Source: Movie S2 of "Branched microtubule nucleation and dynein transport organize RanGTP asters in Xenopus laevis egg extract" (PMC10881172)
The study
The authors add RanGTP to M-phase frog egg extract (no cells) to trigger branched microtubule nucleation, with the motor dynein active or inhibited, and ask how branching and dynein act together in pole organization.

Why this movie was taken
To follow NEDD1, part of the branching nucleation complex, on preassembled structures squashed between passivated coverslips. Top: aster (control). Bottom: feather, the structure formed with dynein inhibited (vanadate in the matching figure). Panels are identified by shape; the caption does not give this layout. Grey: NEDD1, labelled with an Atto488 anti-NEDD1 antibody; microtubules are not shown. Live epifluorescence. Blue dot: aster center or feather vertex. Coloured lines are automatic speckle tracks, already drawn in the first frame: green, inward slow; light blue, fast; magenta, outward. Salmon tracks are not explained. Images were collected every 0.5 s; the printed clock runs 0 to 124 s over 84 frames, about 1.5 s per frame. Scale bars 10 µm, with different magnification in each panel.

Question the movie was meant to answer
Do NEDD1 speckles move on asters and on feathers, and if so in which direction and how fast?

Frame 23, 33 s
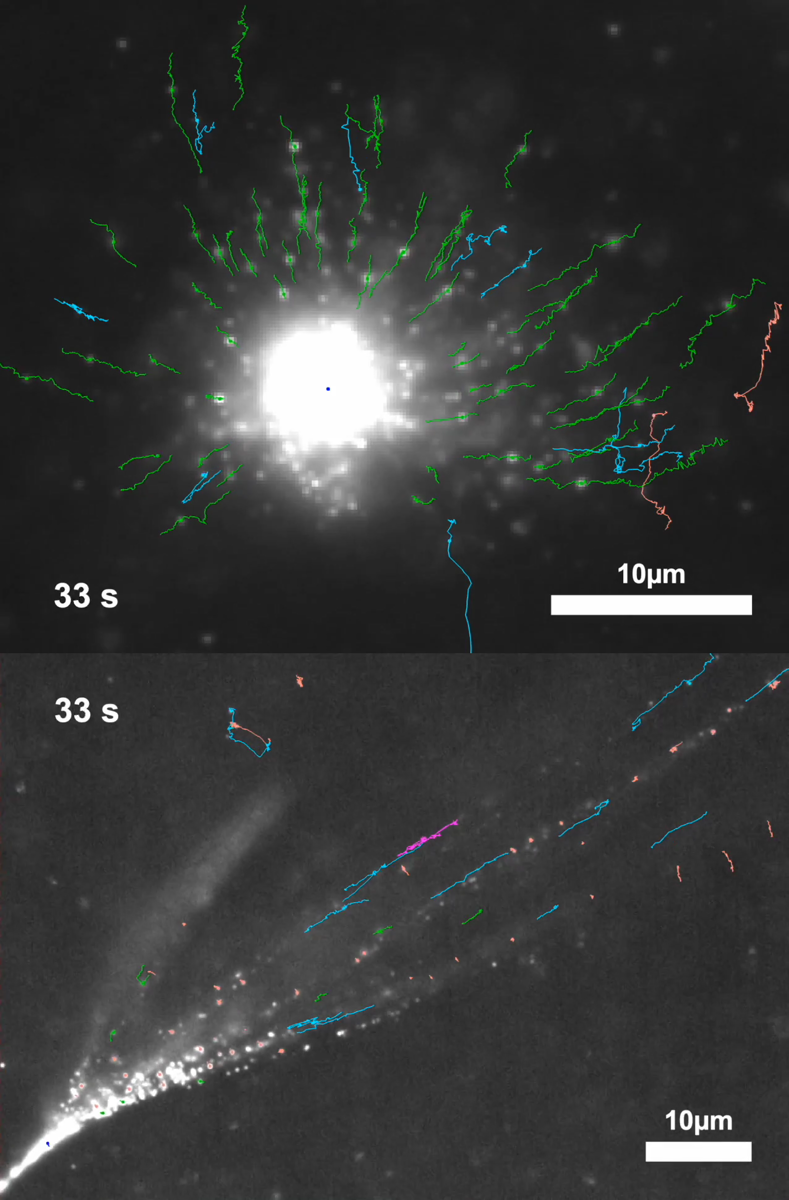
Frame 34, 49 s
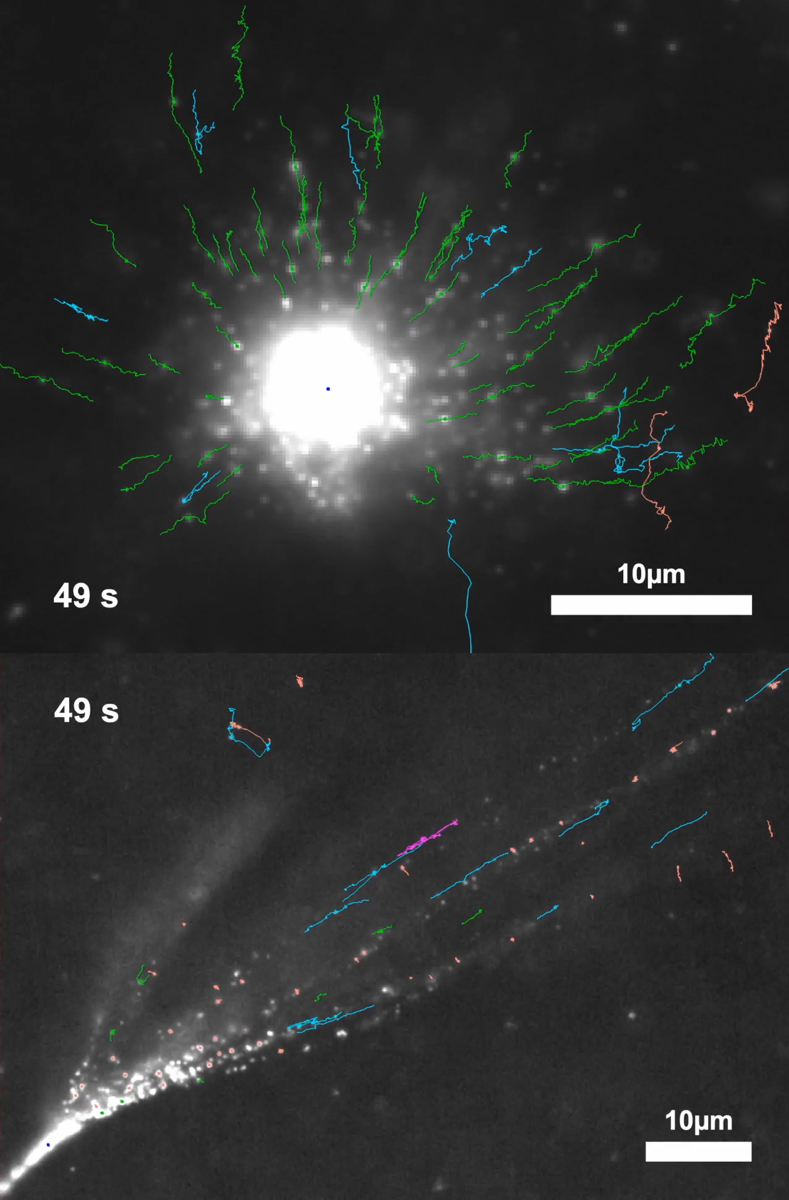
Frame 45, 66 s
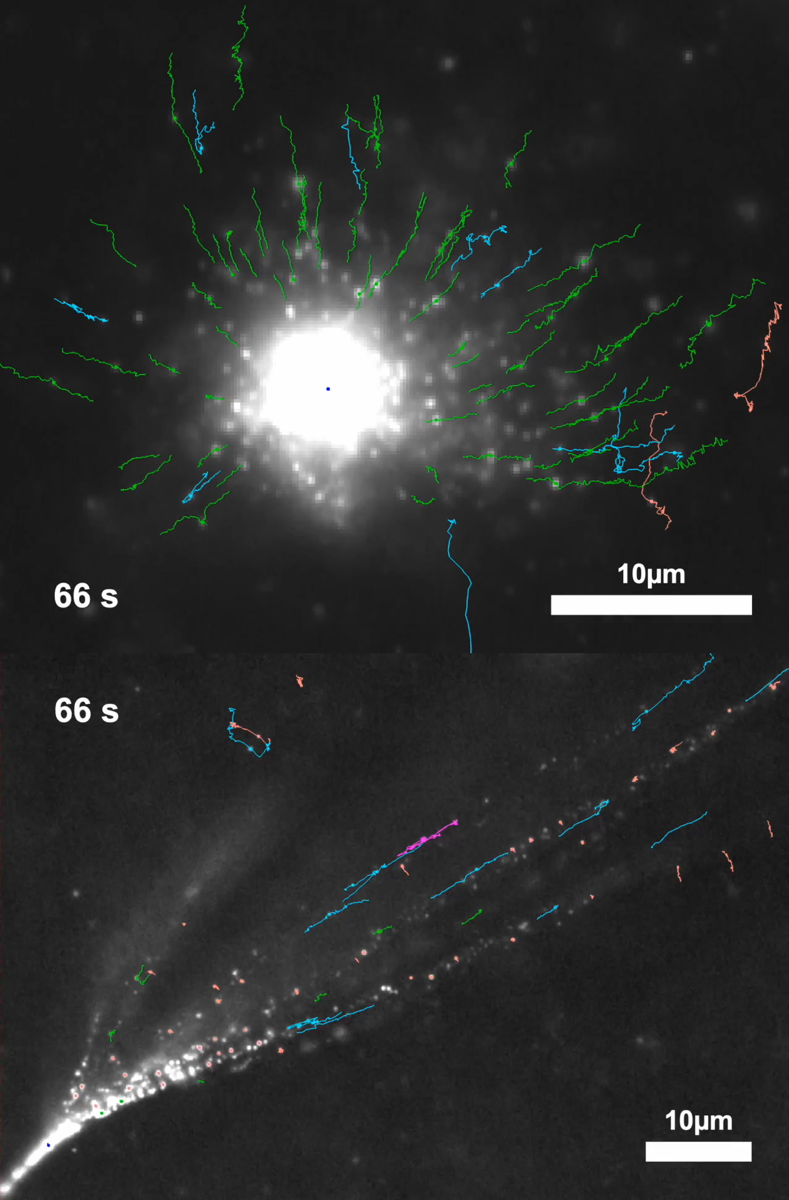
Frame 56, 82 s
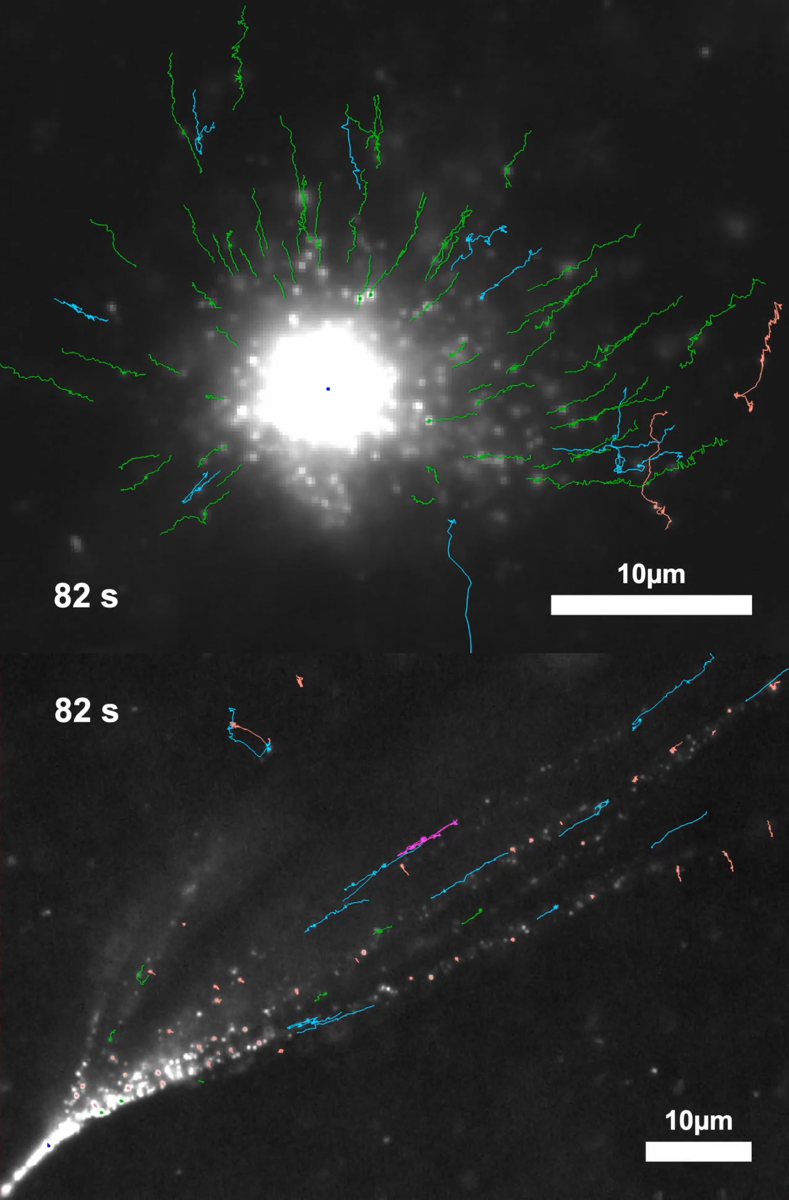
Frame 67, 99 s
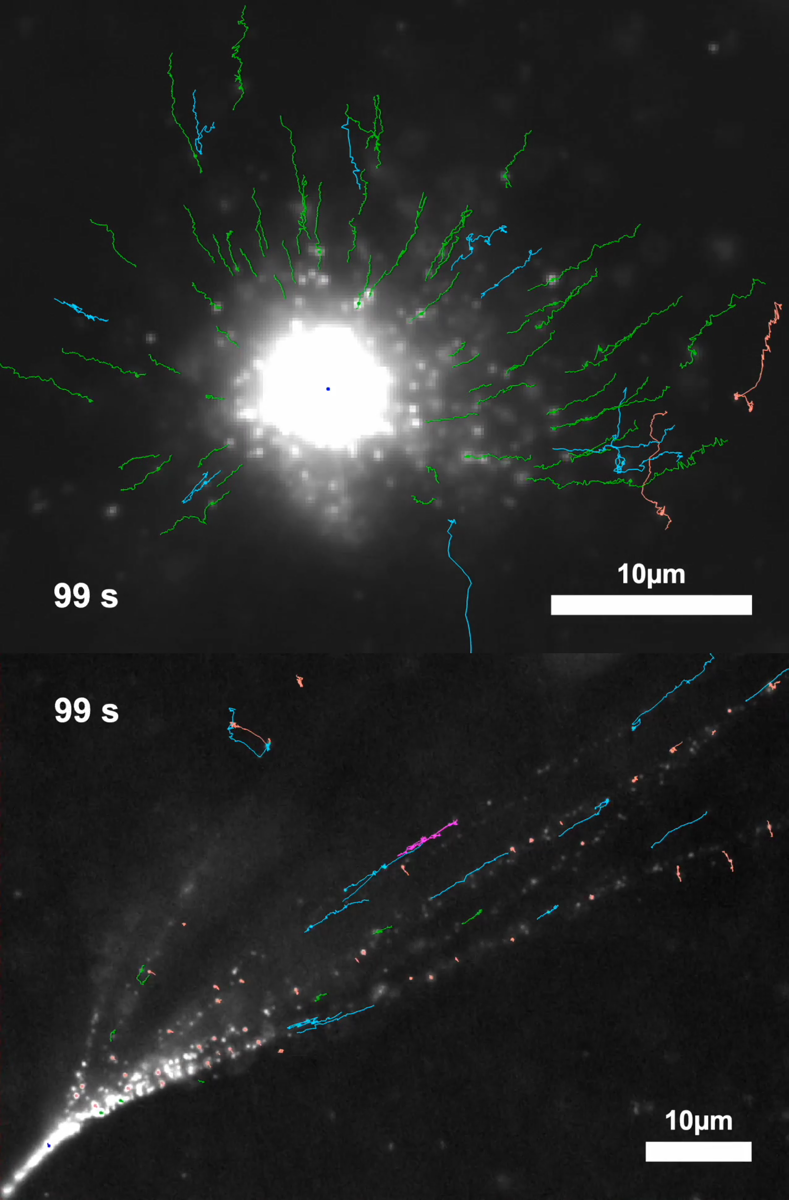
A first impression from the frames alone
Fast, intermittent NEDD1 runs toward the vertex persist with dynein inhibited and pass puncta that stay put. Seen: single speckles run several micrometres toward the vertex at about 14 to 27 µm/min (about 21-42 s, 57-70 s and 109-123 s), with at least one pausing about 30 s and restarting, while neighbouring puncta hold position. Slow aster transport is about 2 µm/min. Inference: two transport modes exist, a slow one lost with dynein inhibition and a fast one that survives it. The fast cargo is probably a NEDD1 particle not built into a branch, walking on a static track. Incompletely inhibited dynein would be expected to slow or stop bound sites too, so a population that is fast and rare looks like a few active motors, or another minus-end motor such as a kinesin-14, and not uniformly weakened dynein.

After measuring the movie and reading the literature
Rare fast NEDD1 runs with dynein inhibited
On one feather with dynein inhibited, most spots of the branching protein NEDD1 stay still while a few make short fast runs, mostly toward the vertex but at least once away from it, and the source paper already reports and plots such runs.

What could not be tested comes first. The released movie is subsampled and carries drawn tracks, so the raw 0.5 s images that would settle blinking are absent. Movie S3, with the second dynein inhibitor, is too sparse, at about 6.6 s per frame. No motor was removed, and polarity and tubulin are not shown. Cause and cargo are therefore inference, and the counts concern one feather.

What is seen: the feather is almost still, yet a few NEDD1 particles run along it. Kymographs along the authors' light-blue tracks show oblique lines crossing unmoving puncta. A reader of stills partly sees annotation, because small coloured markers move with the tracked positions. Grey light around the markers, outside all coloured pixels, is nevertheless raised: median z 1.78 against 0.02, although about a third of marker positions do not exceed z of 1.

Seven run segments could be read: six toward the vertex, at 13 to 39 µm/min, and one away, from 36.4 to 39.9 µm at about 35 µm/min. One inward speckle nearly stalls for about 20 s, then covers 4.3 µm in about 10 s. Pausing and restarting is thus confirmed, and drift excluded, since neighbours hold position.

With colour masked, tracking gave ten candidates. Shifting each site's own blinking in time gave a mean of 1.27 and never more than 3 in 30 trials, so blinking neighbours do not explain the set. They may explain single members: several are weak by eye. The split was five each way, but 5:3 and 4:1 at stricter thresholds, and the last outward one may be a mislink. Outward runs exist, but inward ones predominate in the strongest data.

The first reader's inference is therefore only partly supported. Inward predominance suits a few active dyneins. The outward run, and outward steps in Figure S3B, mean one minus-end motor is not the whole account unless polarity is mixed. The one kinesin-14 speed I checked, 8.9 µm/min, is below most runs. I favour a small motile minority moved by more than one means, at about 45%, with residual dynein close behind at 35%.

The paper has the observation. Its text says fast and short movements occurred in feathers, and Figure S3B plots vanadate tracks from three feathers with plateaus and fast steps both ways. Figures 2, 3, 5, S5 and S6 add no run analysis. What remains is a rough description and an untested idea, so I score it low.

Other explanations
(a) A few still-active dyneins drive most runs (about 35%). For: inward predominance; 25-39 µm/min is of dynein order (general knowledge); after acute vanadate asters keep a small inward median speed. Against: 0.5 mM vanadate used; the outward run and the outward tracks of Fig S3B, unless bundle polarity is mixed, which was not measured. 
(b) Kinesin-14 alone (about 5%). Against: the one speed I checked, HSET-tubulin clusters, is 8.9 µm/min and minus-end directed. No kinesin-14 test exists here. 
(c) Diffusion along the lattice or drifting loose particles (about 10%). Against: near-straight steady travel of 4-5 µm in 9-10 s. 
(d) Links between blinking puncta (about 5% for the whole set, higher for single crowded candidates). Against: site-shift null mean 1.27, max 3, against 10; ring signal. For: weak crowded candidates. 
(e) Drift of stage or feather: excluded for these runs, neighbours stay put.

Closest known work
PMC10881172 (opened), the source: same experiment, same fast feather movements reported and plotted, and other motors or loads suggested for the aster ones. What is left as new is only a rough description of direction, pausing and speed in one feather, and an untested cargo idea. 
PMC6037785 (opened, passages): HSET/kinesin-14 with soluble tubulin runs at 8.9 µm/min; purified proteins, no NEDD1. 
PMC13159102 (opened, passages): HSET carries CDK5RAP2 condensates along microtubules; purified proteins, not egg extract or NEDD1. 
PMC11812572 (search opening only, not opened): NuMA activates dynein to carry minus ends.

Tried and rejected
First tracker with the dense axis: 38 runs, but 13-28 in shuffled frames, discarded. Second tracker without masking colour set aside after the moving markers were recognised. Movie S3 unusable for fast runs (frame spacing). One Movie S4 axis showed no clear run. My earlier emphasis on balanced two-way motion was narrowed: the 5:5 split becomes 4:1 at the strictest threshold. Aster speed was not remeasured; 32.6 nm/s is the paper's.

